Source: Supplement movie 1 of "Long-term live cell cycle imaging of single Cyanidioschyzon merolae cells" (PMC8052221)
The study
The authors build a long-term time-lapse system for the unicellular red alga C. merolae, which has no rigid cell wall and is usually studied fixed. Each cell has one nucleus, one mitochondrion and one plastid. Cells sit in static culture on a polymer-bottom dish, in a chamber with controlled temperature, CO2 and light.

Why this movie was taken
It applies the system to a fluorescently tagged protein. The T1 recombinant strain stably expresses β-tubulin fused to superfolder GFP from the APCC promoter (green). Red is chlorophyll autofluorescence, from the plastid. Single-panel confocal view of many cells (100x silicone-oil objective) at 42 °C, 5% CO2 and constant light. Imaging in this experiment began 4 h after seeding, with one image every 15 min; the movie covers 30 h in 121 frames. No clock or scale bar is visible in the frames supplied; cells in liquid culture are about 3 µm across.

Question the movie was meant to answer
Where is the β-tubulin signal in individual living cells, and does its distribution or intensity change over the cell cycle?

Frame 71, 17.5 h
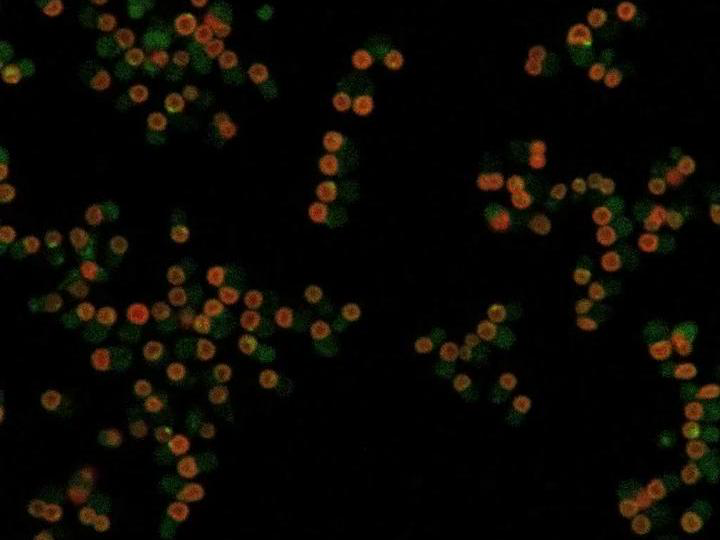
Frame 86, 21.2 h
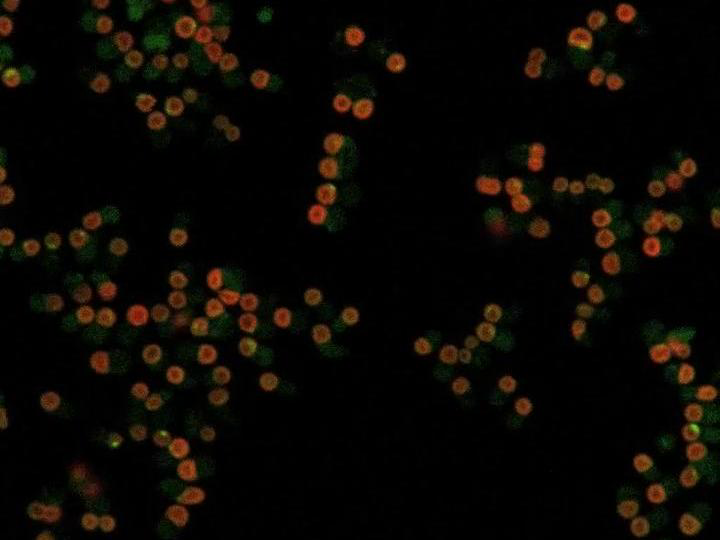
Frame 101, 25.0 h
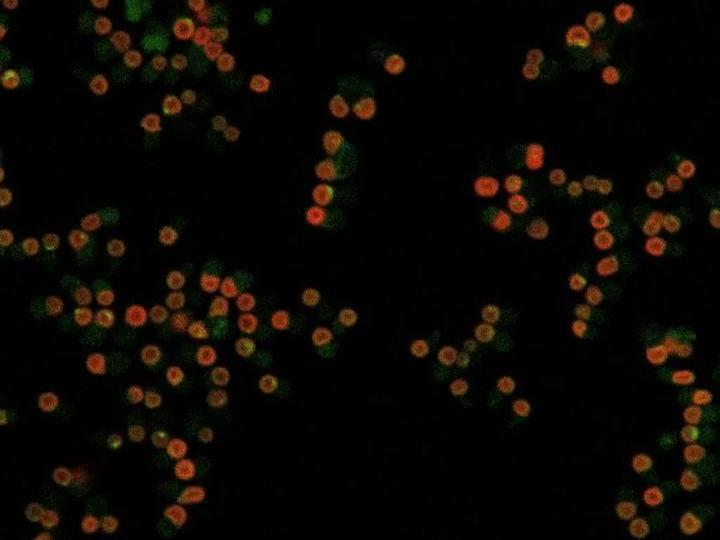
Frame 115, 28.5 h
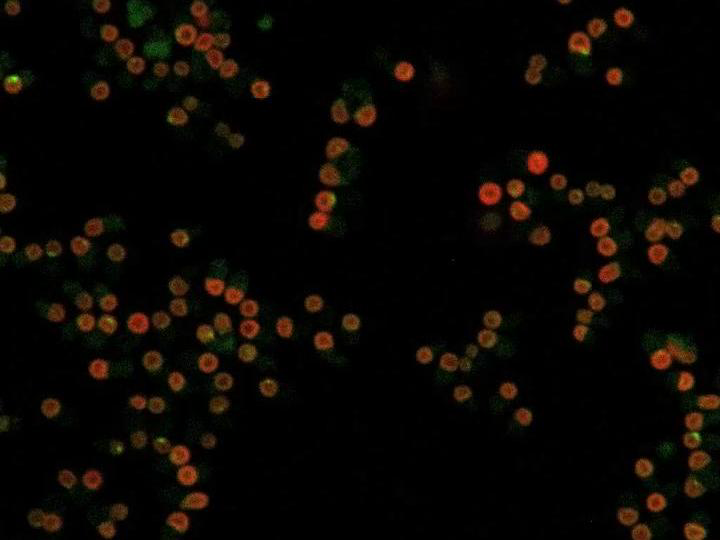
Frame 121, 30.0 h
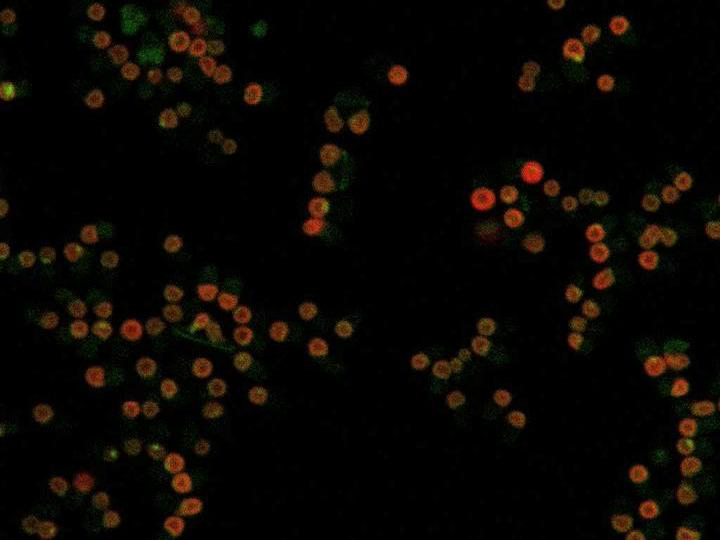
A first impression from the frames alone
Spindle extends, halves recoil, and a second bar forms about three hours later beside the same plastid pair. Seen: a patch at 25.0 h becomes a long bar by 26.5 h, then two end tufts by 27.2 h, then one patch beside both plastids by 28.2 h, and a new bar from 29.0 h to the end. Inference: cytokinesis probably failed and the cell assembled a spindle again. This could be re-entry into mitosis after mitotic exit, or a spindle that collapsed and was rebuilt within one mitosis. The wall-less surface might let the halves merge back. The two explanations differ in whether chromosomes separated the first time.

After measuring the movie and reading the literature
Dividing alga springs back, then stretches again
In one of 13 dividing red-alga cells examined, the stretched division spindle parted into two tufts, the halves slid back together, and within about an hour a continuous spindle stretched out again across the same two plastids.

What cannot be tested comes first: this movie has no chromosome, membrane, spindle-pole or cyclin marker, there is no second movie, and the event is unfinished at the last frame. The claim is therefore about one cell of 13 bar events inspected.

Cyanidioschyzon normally divides in one direction: a short spindle lengthens, parts, and each daughter keeps fading tubulin. The flagged cell departs from this. Its plastid divides at about 13.5-14.5 h, and for some eleven hours the two plastids share one green cell body. A bar forms at 25.5 h and reaches 57 px at 26.5 h. By 27-27.75 h there are two tufts about 45-50 px apart. At 28.0 h they are 23 px apart; at 28.25 h they are one patch. A continuous bar returns at 28.75-29.0 h and is 65 px long at the end.

Did the bar really part? Along the brightest route between the poles, the middle falls from 0.56-0.58 of pole brightness to 0.00-0.19, as low as in neighbours that stayed divided, then returns to 0.63 or more. That favours a break in the visible bundle. A bridge too faint or out of focus is not excluded.

None of the other 12 bars was followed by a second one in the frames sampled; in three, the halves came close or touched and stayed two. One of those 12 shows a milder reversal: it shortened from 40 to 27 px before parting, regrew to 55 px and divided.

My preferred reading, inferred, is incomplete division: the halves remained connected, were drawn back, and the spindle extended again in the same mitosis. The interval of 0.75-1 h is far too short for the stages that precede mitosis, and no further plastid division is seen. Two measurements pull the other way. The gap is as deep as in divisions that held, and the episode lasts at least 4.5 h against under 0.5 h for stage V. A third weakens my case against an overlapping cell: regional green falls 18% as the tufts meet and rises 20% as the second bar forms, though not above its first-bar level. Re-entry into mitosis, the reader's first option, is weakly supported but not excluded; the collapse-and-rebuild option fits better.

The source paper says in general terms that microtubules expand and contract before cytokinesis and that some cells fail to divide. It does not describe or show tufts rejoining and a second bar. Failed abscission in this alga and anaphase spindle collapse in yeast are known. What is left is one clear example of late reversal, its cause untested.

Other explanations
1. Re-entry into mitosis after exit: about 10%. For: telophase-like tufts with a deep gap, then a new bar. Against: too little time, no new plastid division seen; normal daughters keep tubulin signal up to 90 min. Chromosome and cyclin state untested.
2. The bar never broke; it thinned, curved or left focus, then shortened and lengthened: about 15%. For: 15 min sampling, weak late signal, left plastid beside the path (up to 38% of the unrestricted path crosses plastid at frame 111, where bleed-through subtraction is least reliable). Against: both the restricted and unrestricted paths give the same low values (0.00-0.19), equal to completed splits.
3. Two overlapping cells, or a separated sister, made the second bar: about 7%. For: regional green rises 20% as it forms. Against: total stays below the first-bar level, one bar spans both plastids, and a sister's bar should centre on one. A loose out-of-focus plastid passes at left until frame 106 and is gone before the recoil.
4. Fully cleaved daughters fused again: about 3%. Daughters M, J and F came close or touched without fusing.

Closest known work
Nearest: PMC8052221 (opened), the source. Same movie; it states microtubule expansion and contraction before cytokinesis and failed cytokinesis in general terms. Left as new: in one cell, reversal after the spindle had apparently parted, followed by a second continuous bar.
PMC7169423 (opened, passages): blocking VPS4 in C. merolae leaves cells joined by long bridges, most spanned by the spindle. Same organism and failed abscission; fixed cells, no recoil in the passages read.
PMC9018073 (opened, passages): fission-yeast anaphase spindles collapse on loss of overlap in ase1 deletion. Same kind of collapse; other organism, mutant; no second extension in the passages read.
PMC3776220 (opened, passages): Dictyostelium gskA-null cells stall elongation and become multinucleate; no recoil after extension in the passages read.

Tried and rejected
Ridge search for bars: 213 detections, many noise or plastid rims late on; used only to find events, so 13 is not an exhaustive count.
Lower-right cell measured without size limit merged with its neighbour at frame 10; re-measured.
Hidden-bridge test: no bridge above the level of completed splits; cannot exclude one below detection or out of focus.
Green-sum test: came out mixed, not constant; two comparison regions were steady, one fell throughout.
Cell near x 680, y 335 as a second failed division: persistent bright patch, no clear bar cycle.
Cells M and F as second cases: halves approach, no second bar.
Plastid separation abandoned after frame 117 because plastids touch. No micron scale derived.

